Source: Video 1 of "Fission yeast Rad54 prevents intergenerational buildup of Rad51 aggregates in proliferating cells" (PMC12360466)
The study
The authors use live imaging and genetics in vegetatively growing fission yeast (Schizosaccharomyces pombe) to ask what the DNA translocase Rad54 does to the recombination protein Rad51 during normal proliferation.

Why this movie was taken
It is the wild-type reference, without drug treatment, for comparison with rad54-deleted cells. Cells carry native Rad51 plus an extra copy tagged with mNeonGreen (Rad51-mNG), expressed from the rad51 promoter; the strain listed for the matching figure also carries Rad52-mCherry. The movie is one greyscale panel labelled 'wild type', taken to be the Rad51-mNG channel. Cells grow in a microfluidic chamber and are imaged by spinning-disk confocal (Z-stacks of 11 slices, 0.5 µm apart). The printed clock runs from -40 to 200 min, apparently in 10 min steps; time zero is not defined in the caption but is probably septation, where the authors' analysis starts. A white arrow marks the nucleus shown in the matching figure. The length of the scale bar is not stated.

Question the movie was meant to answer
How does the Rad51 signal in the nucleus of a proliferating wild-type cell behave over time, and does its distribution or brightness change?

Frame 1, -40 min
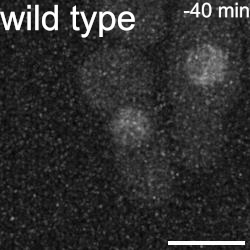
These fission yeast cells are in ordinary growth, and most of their visible Rad51-mNG is a diffuse pool inside the nucleus. Two round nuclei stand out above a much fainter cytoplasm, which just traces the cell bodies. One nucleus is brighter than its neighbour, which could mean more Rad51 or simply a different depth or cell-cycle stage. Neither holds a distinct focus or filament: the fine grains inside resemble the speckle outside the cells, so they are probably noise.

From other work, Rad51 assembles on single-stranded DNA at breaks and damaged replication forks, helped by Rad52 and other mediators, and then searches for a matching duplex. Rad54, an ATP-driven motor on double-stranded DNA, helps complete strand exchange and can strip Rad51 from duplex DNA. A cell must therefore both load Rad51 where it is needed and clear it afterwards. The movie asks how that balance looks without added damage, when replication itself is the likely main source of lesions.

If time zero is septation, which in fission yeast roughly coincides with S phase, the cell being followed is probably in late G2 now. Its single, undivided-looking nucleus would fit, with Rad51 mostly unassembled, although small or short-lived assemblies could escape detection.

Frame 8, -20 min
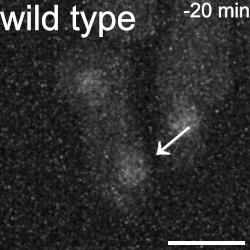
The followed cell has gone through mitosis and shared its nuclear Rad51-mNG between two daughters. It still had one central nucleus at -30 min. By -20 min the middle of the cell is empty and two smaller nuclei lie toward opposite ends, the arrow marking one of them. Fission yeast is known to divide its nucleus within an intact envelope (PMC2953530), which would help keep Rad51 nuclear. The pool dims before it is split: the mother nucleus loses about a quarter of its signal above cytoplasm between -40 and -30 min, and the daughters start no dimmer than that. The cytoplasm does not fade, so bleaching is an unlikely cause, but a shift in focus or a real fall in nuclear Rad51 before mitosis would both fit. Septation about 20 min from now would fit this timing, supporting the earlier late-G2 guess.

At -30 min the mother nucleus held a tight pair of small spots. They are no brighter than the strongest grains in the same nucleus at -40 min and appear at a single time point, so they are probably noise rather than a brief Rad51 assembly. Neither daughter shows a clear focus now.

The neighbour probably divided in the same interval, with a sister out of view. Its nucleus also dimmed at -30 min; by -20 min it covers about a third less area and lies more than one nuclear diameter closer to its cell's end.

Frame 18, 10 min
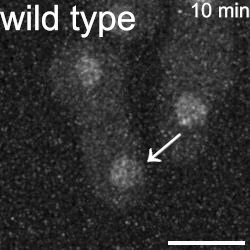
The two daughter nuclei finish separating and regain a clearer nuclear Rad51-mNG pool, without an obvious focus or filament forming in the arrowed one. They move farther apart by -10 min, probably the end of spindle elongation, then stay near opposite ends. Both grow brighter and sharper up to 0 min and are about level at 10 min, while the cytoplasm hardly changes. Bleaching is therefore an unlikely cause of their earlier dimness. Rad51 import or new synthesis could refill them. The neighbour's nucleus brightens in step, which fits its having divided at the same time, though better focus may explain part of the gain.

A faint dark band begins to cross the cell midway between the two nuclei at 10 min, probably the growing septum excluding cytoplasmic Rad51. That supports zero being close to septation and places these nuclei in or near S phase, although nothing here reports replication. The arrowed nucleus stays finely mottled, suggesting that any Rad51 loaded at forks is too little, too scattered or too brief to stand out. At 10 min the neighbour's nucleus has a small bright patch at its edge, perhaps a Rad51 assembly, but one time point cannot rule out noise.

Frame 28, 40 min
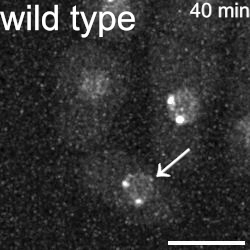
The arrowed daughter nucleus begins gathering Rad51-mNG into discrete assemblies just as its cell completes division. A dark septum crosses the cell between the sister nuclei at 20 and 30 min, and by 40 min the two cells have separated, the arrowed one swinging to a new angle. Its nucleus is still mostly mottled at 20 min, with one brighter grain, but by 30 min it carries two bright foci at its edge, and a similarly placed pair is still there at 40 min while the diffuse pool looks slightly dimmer. Recruitment from that pool could explain this, though focus may contribute. The neighbour's edge patch, which I treated as possible noise, persists, strengthens and is joined by a second bright focus at 40 min, so it was probably a real early assembly. A fainter septum in the neighbour supports its having divided along with the followed cell.

In fission yeast S phase roughly coincides with septation, so these foci probably arise during or just after replication, as expected if Rad51 loads on replication-associated single-stranded DNA. Their edge positions could reflect telomeres or rDNA, or arrested forks moved to nuclear pores, which in fission yeast happens after Rad51 loading (PMC7648084); no marker here distinguishes these. The sister nucleus shows no focus although its diffuse pool is about as bright. Its blurred outline still makes this limited evidence for a difference.

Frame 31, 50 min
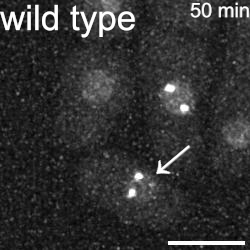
The arrowed nucleus keeps two Rad51-mNG assemblies and adds more protein to them: both foci are brighter than at 40 min and each covers nearly twice the area, while the surrounding pool has hardly changed since then. The pool is a little fainter than when foci first appeared at 30 min, so continued recruitment from it is plausible but not shown. The foci look near saturation, so their gain is underestimated.

The foci have changed places within the nucleus, and so have the neighbour's pair, which now sit on nearly opposite sides. Chromatin movement or nuclear rotation could do this, but at 10 min intervals one assembly could also have dissolved and another formed. All four remain compact, with only the neighbour's upper focus slightly elongated, so no long filament is evident.

The sister nucleus is better outlined yet still diffuse, which strengthens the case that daughters differ, probably because spontaneous lesions arise, or persist, unequally between them.

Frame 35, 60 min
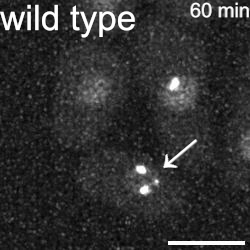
The two nuclei now take different courses: the arrowed one adds a Rad51-mNG assembly, while the neighbour goes from two foci to one. In the arrowed nucleus both large foci persist and are somewhat bigger, and a small third focus sharpens at the nuclear edge, close to a faint smudge seen at 50 min, so it is probably a young assembly rather than noise. The surrounding pool falls to its lowest level so far, about 40% below that at 30 min, which fits recruitment into the foci, though defocus remains possible.

The neighbour's single focus is larger than either earlier one and clearly elongated, with no second one across the nucleus, but it covers about a quarter less area than the pair together. The two may have come together or overlap in projection; in budding yeast, several breaks can coalesce into fewer foci and separate again (PMC6415866). Alternatively, one was dismantled, perhaps with Rad54's help, while the other grew into a short, thick filament or bundle. The smaller total leans toward some loss, although saturation and overlap make that uncertain. This nucleus still keeps a visible diffuse pool.

The sister nucleus stays diffuse, although it is blurrier now.

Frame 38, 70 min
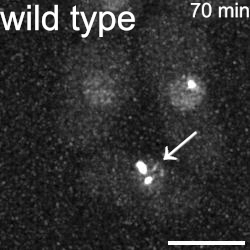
Both nuclei are remodelling their Rad51-mNG assemblies, now in opposite directions. In the neighbour, the single focus has become smaller and rounder. That is what partial disassembly would look like, perhaps as repair proceeds and with Rad54 helping, and it continues the fall in total focus area seen at 60 min. The diffuse nuclear pool is better outlined but no brighter, so the movie does not show where the lost Rad51 went. Any short filament there was not maintained.

In the arrowed nucleus, the upper assembly is larger and more elongated, and lies closer to the lower one, which has become smaller. The upper one may be growing along DNA, or may have taken in or overlapped part of another assembly; nuclear rotation could also shorten the apparent gap. The third focus did not mature as I expected: only faint short streaks remain on that side, which could be a dispersing assembly or thin Rad51 structures, though they are barely above noise.

The sister nucleus still shows only a diffuse pool, so the daughters' difference persists.

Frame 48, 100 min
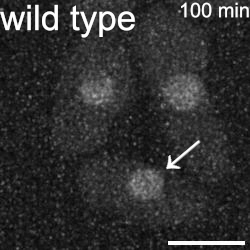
Both nuclei clear their Rad51-mNG assemblies and return to a diffuse pool. The neighbour's focus is gone by 80 min. At that point the arrowed nucleus still holds one large two-lobed body, probably its two main foci drawn together with some loss, since it covers about a third less area than they did, plus a small focus where the streaks had been. By 90 min all of this has gone, and nothing reforms by 100 min.

Assemblies last about 50 to 70 min in each nucleus. They shrink first, over about 20 min in the neighbour, and the remainder vanishes within one 10 min step. As they go, the arrowed nucleus's pool becomes clearly brighter, more than its sister's, which suggests that some Rad51 is released back into it. The neighbour's pool does not rise when its focus disappears, however, so release is not shown in general; Rad51 could also be degraded, or be diluted through the nucleus. A focus change would hardly hide every assembly in such well-outlined nuclei.

Clearance fits strand exchange finishing with Rad54 stripping Rad51 from duplex DNA, probably in G2. This movie shows neither repair nor Rad54, so the rad54-deleted comparison must test that.

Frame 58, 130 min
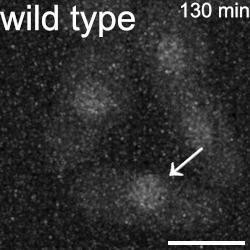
The neighbouring cell enters and completes nuclear division without any visible Rad51-mNG assembly. Its single round nucleus stays diffuse through 120 min, fading somewhat at that last point, then by 130 min it is replaced by two smaller, dimmer nuclei toward opposite ends of the cell. The same split, again after a fade, was seen in the followed cell at -20 min. The sister nucleus also fades at 120 min, so focus may contribute to this one.

This division supports placing the earlier clearance in G2: the neighbour lost its last focus by 80 min, some 40 to 50 min before dividing. The neighbour's nucleus appeared to divide in the same step as the followed cell's, near -20 min, yet it formed foci 10 to 20 min earlier, cleared them about 10 min earlier and now divides first, about 150 min later. It therefore seems to run through the cycle faster, perhaps because it is the larger cell, since fission yeast enters mitosis at a threshold size (PMC3956294). Removing Rad51 before mitosis would probably help sister chromatids separate free of recombination links, but the order alone does not show that division waited for it.

The arrowed nucleus and its sister remain undivided and diffuse, with no lasting focus, so the arrowed cell is probably still in G2.

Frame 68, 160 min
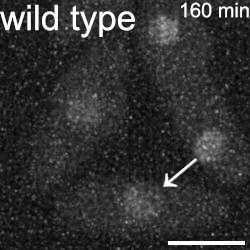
The neighbour finishes separating its daughter nuclei and rebuilds a concentrated Rad51-mNG pool in each, repeating what the followed cell did after its own division. The daughters move well apart between 130 and 140 min, then settle near opposite cell ends. They grow brighter and sharper, becoming compact and round by 160 min. The arrowed and sister nuclei dim by 160 min, so a field-wide focus change cannot easily explain the daughters' gain. Renewed import or synthesis probably contributes, although each cell could sit at a different depth.

The arrowed nucleus and its sister stay undivided and diffuse, with no persistent focus. The arrowed nucleus has now gone about 70 min since clearing its assemblies without dividing, longer than the neighbour's 40 to 50 min, so clearance does not set a fixed countdown to mitosis. The sister showed no clear foci yet is also undivided, so slow repair is not needed to explain the wait. Both are probably still in G2.

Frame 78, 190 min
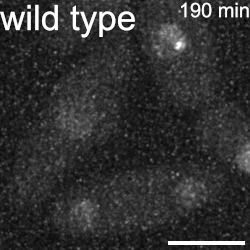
The cells begin a second round of the same cycle: the arrowed nucleus divides without a visible Rad51-mNG assembly, while the neighbour's daughters form new ones. The arrowed nucleus is still single and diffuse at 170 min but has lost about a quarter of its signal since 160 min, while its sister has not changed. By 180 min two small nuclei lie toward opposite cell ends. The followed mother also faded just before dividing, so nuclear Rad51 may fall as mitosis approaches. The arrowed nucleus divided 80 to 90 min after clearing its foci and about 200 min after its own birth, again entering mitosis with a diffuse pool. Its sister remains undivided.

The neighbour's daughters make foci 40 to 50 min after their division, close to the arrowed nucleus's 50 min. A dark septum lies between them at 170 and 180 min, and the two cells have separated by 190 min. In both rounds foci therefore appear around septation and cell separation, which supports a link to S phase or just after. One daughter shows a single bright edge focus at 170 min that is gone at 180 min, so some assemblies are much briefer than the earlier ones. The other gains one at 180 min and keeps a two-lobed focus at 190 min, though it lies elsewhere in the nucleus. By then the first daughter has shifted partly out of view as its cell moves away.

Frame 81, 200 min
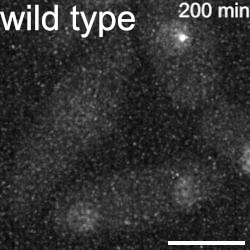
The neighbour's daughter keeps its Rad51-mNG assembly for a third time point and packs it into one compact focus, while the arrowed nucleus's two daughters rebuild a diffuse pool. The two-lobed focus becomes a single bright, rounder one covering about the same area, so its two lobes have probably merged, although overlap in projection or loss of one with growth of the other remains possible. The surrounding pool looks somewhat fainter, as it did when the arrowed nucleus held foci, but focus may contribute.

The arrowed nucleus's daughters stay near opposite cell ends, mottled and without a clear focus. At about 20 min after division that matches their mother, which formed foci only later. The sister's nucleus has faded over the last 30 min and is now too faint to tell whether it is still single. That could mean division is near, since the followed mother and the arrowed nucleus also faded beforehand, but defocus would look the same.

Overall, wild-type Rad51 alternates between a diffuse nuclear pool and compact foci. The two long episodes that finished cleared well before mitosis; the movie ends before this one can be followed to clearance.

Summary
Rad51 moves between a diffuse nuclear pool and compact assemblies, presumably loaded onto single-stranded DNA by mediators and later removed with help from motors such as Rad54. At -40 min the nuclei hold diffuse Rad51-mNG. The followed cell divides its nucleus by -20 min, as the neighbour probably does too, and its daughters' pools brighten by about 0 to 10 min. A septum is clear by 20 min and the two cells have separated by 40 min. The arrowed daughter forms two edge foci at 30 min; these brighten and enlarge through 70 min while its visible pool fades. By 80 min they form a smaller two-lobed body, and by 90 min they are gone and the pool is bright again. The neighbour forms foci from about 10 to 20 min, which shrink after 50 min and are cleared by 80 min, and it divides by 130 min. The arrowed nucleus divides by 180 min. Both enter division without visible foci. The neighbour's daughters make new foci at 170 to 180 min, again around septation, one persisting to the end. Assembly therefore probably begins around S phase, and clearance falls in G2.

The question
Partly answered. Rad51 does change its distribution: the arrowed nucleus is essentially diffuse through 20 min, carries discrete, brightening foci from 30 to 80 min, and is diffuse again from 90 min until it divides (compare 40, 70 and 130 min). Foci stay mostly compact; some elongate or become two-lobed, but no long filament persists. Local brightness clearly rises, but total nuclear Rad51 cannot be judged because foci look near saturation and focus varies. In the companion rad54-deleted movie, foci also appear at about 20 to 30 min, but the arrowed nucleus still carries large, often elongated assemblies at 250 min, and one daughter inherits a bright one. That supports a need for Rad54 in clearance. With so few cells, 10 min steps and no S-phase or repair marker, the wild-type movie cannot establish how typical the timing is, what triggers assembly or whether Rad54 acts directly.

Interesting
1. Sister nuclei differ: the arrowed one carries foci for about 50 min while its sister shows none, although their diffuse pools are similarly bright at the start. Lesions may arise or be inherited unequally. Confidence is low to moderate, because the sister is often blurred. Scoring many sister pairs in full Z-stacks, with Rad52-mCherry, would test this.

2. In the arrowed nucleus the diffuse pool fades by about 40% as foci grow and returns when they vanish, suggesting that a limited pool is recruited and then released. The neighbour's pool changes little while its foci grow and does not rise when they clear, so confidence is low. Summed Z-stack intensities would test conservation, and photoconverting a focus would show whether its Rad51 rejoins the pool.

3. Foci often start at the nuclear edge, sometimes in pairs, and two may come together before clearance (arrowed nucleus, 70 to 80 min). Lesions may be tethered at pores, telomeres or rDNA, then coalesce. Confidence is moderate for edge position and low for fusion. Nuclear pore, telomere and rDNA markers with faster 3D imaging would distinguish these.

